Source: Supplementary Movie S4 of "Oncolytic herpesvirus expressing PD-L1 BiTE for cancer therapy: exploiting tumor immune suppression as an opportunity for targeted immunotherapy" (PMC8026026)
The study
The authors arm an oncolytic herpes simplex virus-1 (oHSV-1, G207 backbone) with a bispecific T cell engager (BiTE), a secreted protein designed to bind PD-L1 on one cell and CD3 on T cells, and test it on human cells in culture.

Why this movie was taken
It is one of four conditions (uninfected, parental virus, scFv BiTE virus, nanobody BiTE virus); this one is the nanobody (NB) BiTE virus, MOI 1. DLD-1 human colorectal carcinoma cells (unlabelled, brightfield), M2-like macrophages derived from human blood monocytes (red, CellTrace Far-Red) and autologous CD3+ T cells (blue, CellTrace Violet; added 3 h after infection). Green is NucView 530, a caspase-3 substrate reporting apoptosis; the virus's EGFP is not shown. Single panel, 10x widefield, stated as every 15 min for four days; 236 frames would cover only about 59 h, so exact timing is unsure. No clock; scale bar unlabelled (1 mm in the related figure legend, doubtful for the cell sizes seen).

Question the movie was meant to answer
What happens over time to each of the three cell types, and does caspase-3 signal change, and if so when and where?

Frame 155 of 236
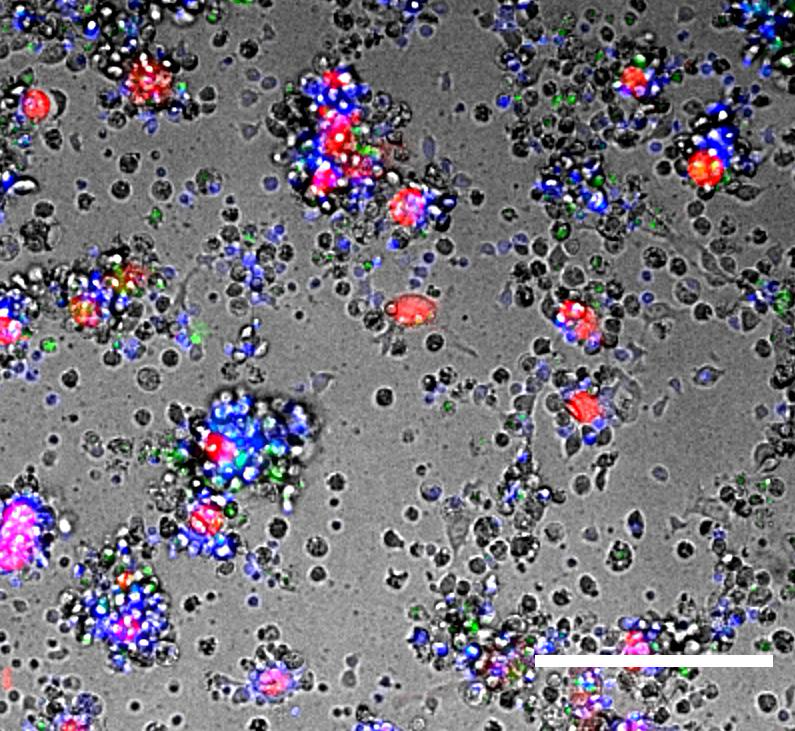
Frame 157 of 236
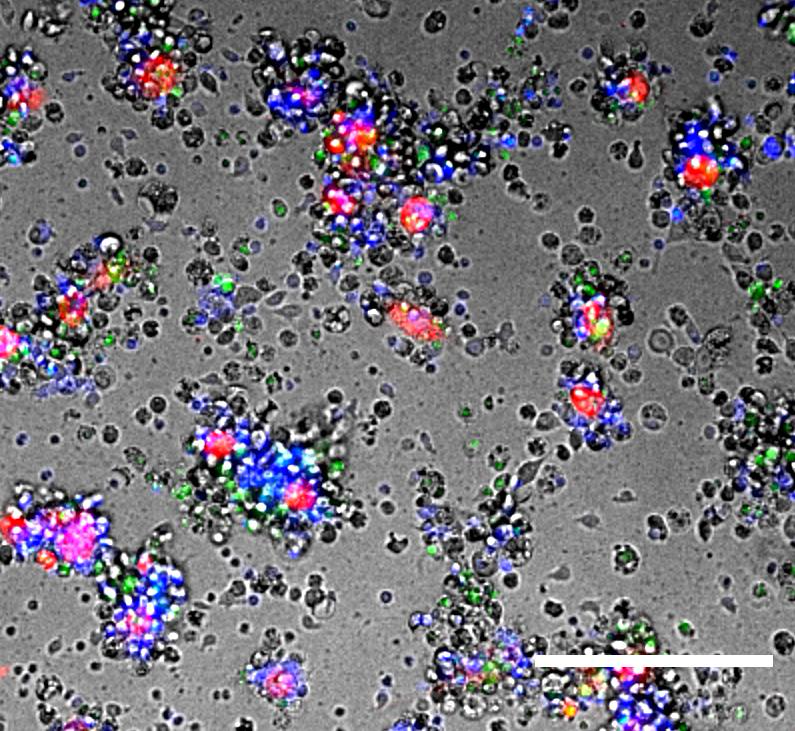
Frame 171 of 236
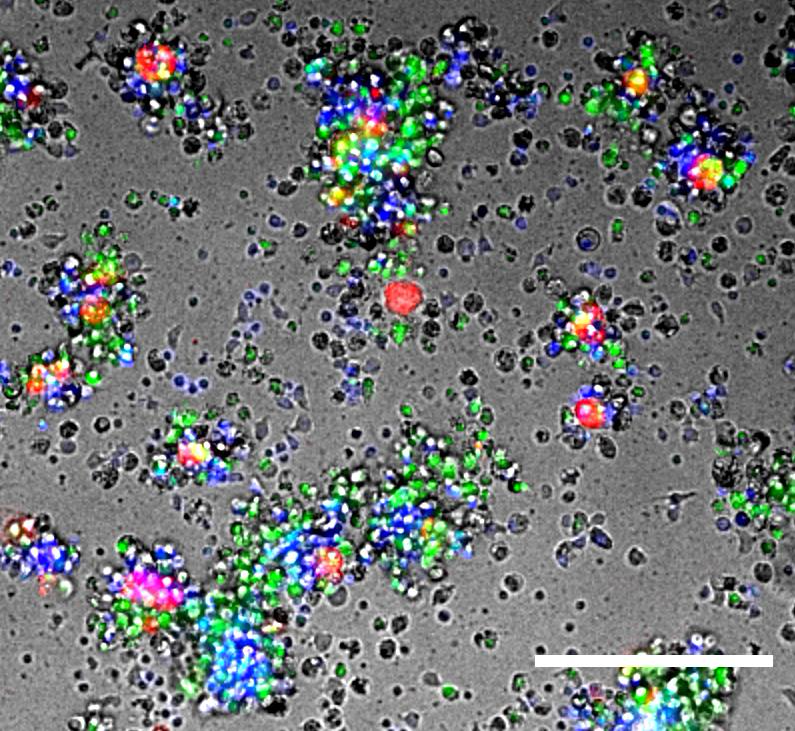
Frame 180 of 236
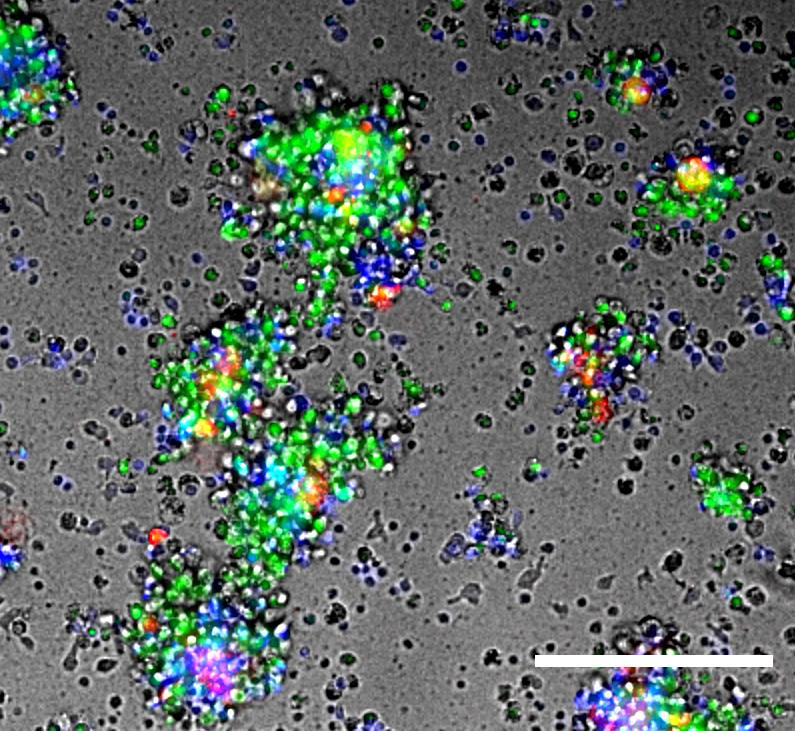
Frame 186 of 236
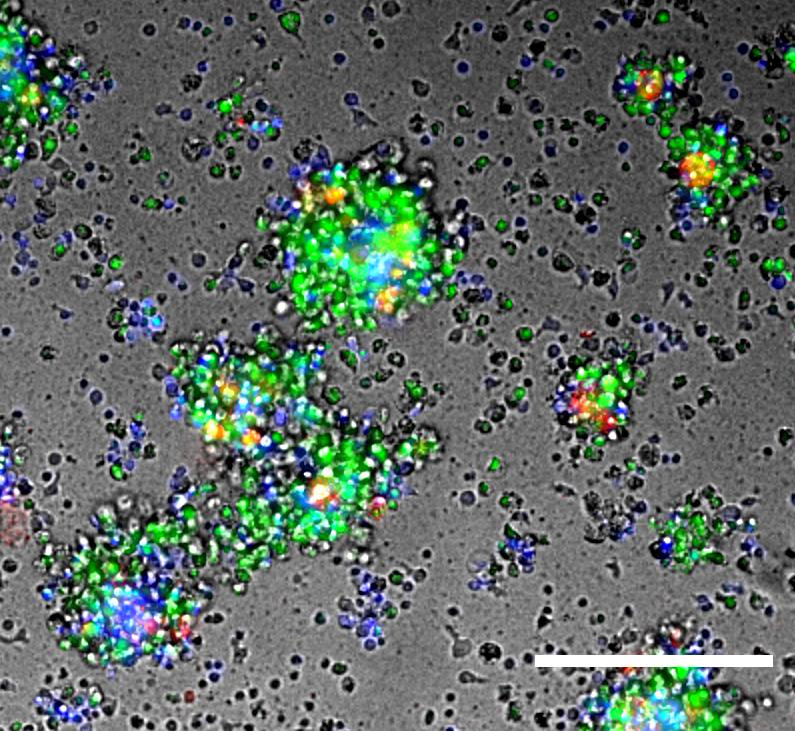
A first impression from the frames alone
Caspase-3 signal starts beside the macrophages in an aggregate, then spreads to its outer cells. Seen: at 157 the central aggregate is nearly NucView-negative. At 162 NucView lies mainly among and beside its macrophages, while the T cell-rich cap above stays negative. At 168 it covers the middle while T cell-rich ends remain mostly dark. By 180–182 it covers most of the mass. The notes say where the signal is concentrated but not the order within one aggregate. Inference: killing may begin where macrophages hold activated T cells and dying tumour cells together, then pass outward through released granzymes, cytokines or virus. Alternatives: the middle is thickest, so sparse signal is summed there first, or the positive cells were simply packed there.

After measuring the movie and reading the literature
Clump middles turn green first; macrophages not shown responsible
In clumps of macrophages, T cells and tumour cells, the cell-death signal is strongest in the middle in nearly every clump, but its rise there leads the edge by little or nothing and is not shown to follow the macrophages, so thick clumps adding up light is the likeliest, though unproven, reason.

Two tests that would settle the cause could not be run: clump thickness is not measurable in one widefield plane, and single-cell onset cannot be tracked inside a dense, moving clump. What follows is about position and timing of signal, not mechanism.

A PD-L1/CD3 engager made by the virus draws T cells onto macrophages and tumour cells, and the culture collapses into clumps. The first reader proposed that death starts beside macrophages in a clump and passes outward.

The appearance is real. In the central S4 clump green is sparse at 154-157, sits mainly in the middle at 162-168, and covers most of the clump by 180-182. The middle is greener than the rim in 55 of 56 aggregate-frames in S4 and 49 of 59 in S3, counting the same clumps repeatedly.

The macrophage part is not shown. Macrophages lie deep, so nearness and depth are confounded. At equal depth, near exceeds far in 33 of 52 aggregate-frames in S4, with an early lean (23 of 33 at 158-166), and in 27 of 54 in S3. In the central clump none of ten frames exceeds a null of relocated macrophages, though this test could miss a weak effect. In S3 the difference reverses at 153 and 156.

The outward wave is weak at best. In the central clump the rim follows the middle by 2-4 frames at the 25-75% marks, but not at 10%, and it was flat at 162-168 while the middle rose. Over all S4 clumps there is no lag, and in S3 the rim is earlier. Clumps joining and turning can also move green cells.

I favour summed light through a thick mass plus mixing (about 60%). The T cell signal is also stronger in the middle, in 42 of 56 and 38 of 59 aggregate-frames, but less so than green, which leaves room for a genuine core bias (about 25%). Macrophage-led spread is about 8%.

Control movies form no thick clumps and cannot test this. The paper reports complete apoptosis by day 4 and shows green clumps; the related supplementary figures 11-15 that I viewed give no order within clumps. The nearest published movie experiment is an EpCAM BiTE adenovirus with caspase dye; confocal organoid work found weak, IFN-gamma-dependent bystander killing. What is left as new is a count with an ordinary likely explanation. Optical sectioning of single clumps would decide it.

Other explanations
1. Real core-first or core-biased death, independent of macrophages (crowding, longest contact, dying cells gathered inwards). FOR: 55/56 and 49/59 aggregate-frames; green gradient steeper than blue; 2-4 frame edge lag in the central aggregate. AGAINST: no lag over all S4 aggregates, opposite order in S3. About 25%.

2. Macrophage-centred killing passing outward (first reader). FOR: raw near > far in the central aggregate at 162-175 (0.40 vs 0.15 at 168); 23 of 33 S4 aggregate-frames near > far at 158-166; S4 whole-field depth-matched values 0.038, 0.025, 0.041 at 162, 165, 168 against null means 0.010, 0.001, 0.002, sd 0.025, 0.019, 0.032. AGAINST: none of ten frames above null in the central aggregate; S3 27 of 54, and reversed at 153 and 156 (-0.163, -0.139; null sd 0.047, 0.046); macrophage pixels reach half-maximum late in S4 (176), though colour overlay and loss of red make that timing weak. About 8%.

3. Delivery by fusion and rotation as main cause: neighbours carrying positive cells are seen joining; contribution not quantified. About 7%.

4. Channel artefact: Methods state that NucView (Cy3 channel) was undisturbed by viral EGFP. Overlay hides green in magenta pixels; 6-27% of near-macrophage pixels excluded.

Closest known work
PMC5538299 (opened, passages): nearest. Oncolytic adenovirus with EpCAM BiTE, SKOV3 or DLD cells, fibroblasts and T cells, 10x every 15 min, caspase 3/7 dye; BiTE-dependent apoptosis. Differs: fibroblasts instead of macrophages; no within-clump order in the passages read.

PMC8771540 (opened): CEA-CD3 engagers on colon spheroids and organoids, live confocal caspase-3; weak bystander killing needing IFN-gamma. No macrophages; no core-to-edge order in what was read.

PMC6873687 (opened with a keyword search that matched nothing; abstract): T cell engagers depleting tumour macrophages.

PMC11967296 (abstract only): bispecific-driven bystander killing of distant antigen-negative clusters via IFN-gamma and TNF-alpha.

Left as new: only the middle-over-rim count in two movies, whose cause is unresolved.

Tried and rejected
Raw near/far comparison: rejected because macrophages sit deep. First relocation-null script gave no output; replaced by checks. Positive control: small synthetic green discs near macrophages raised the depth-matched score by roughly 0.03-0.08, detectable against the early whole-field null (sd 0.01-0.03), not reliably against the central-aggregate null (sd 0.04-0.18). A weak macrophage effect cannot be excluded. T cell-rich areas being later: S4 blue-rich mostly as green or greener (0.259 vs 0.219 at 168), S3 less green (0.230 vs 0.371 at 153), inconsistent. Aggregates with vs without macrophages: too few without (0-2 per frame) to compare. My earlier statement that deep and edge rise together is narrowed: true of all S4 aggregates pooled, not of the central one.

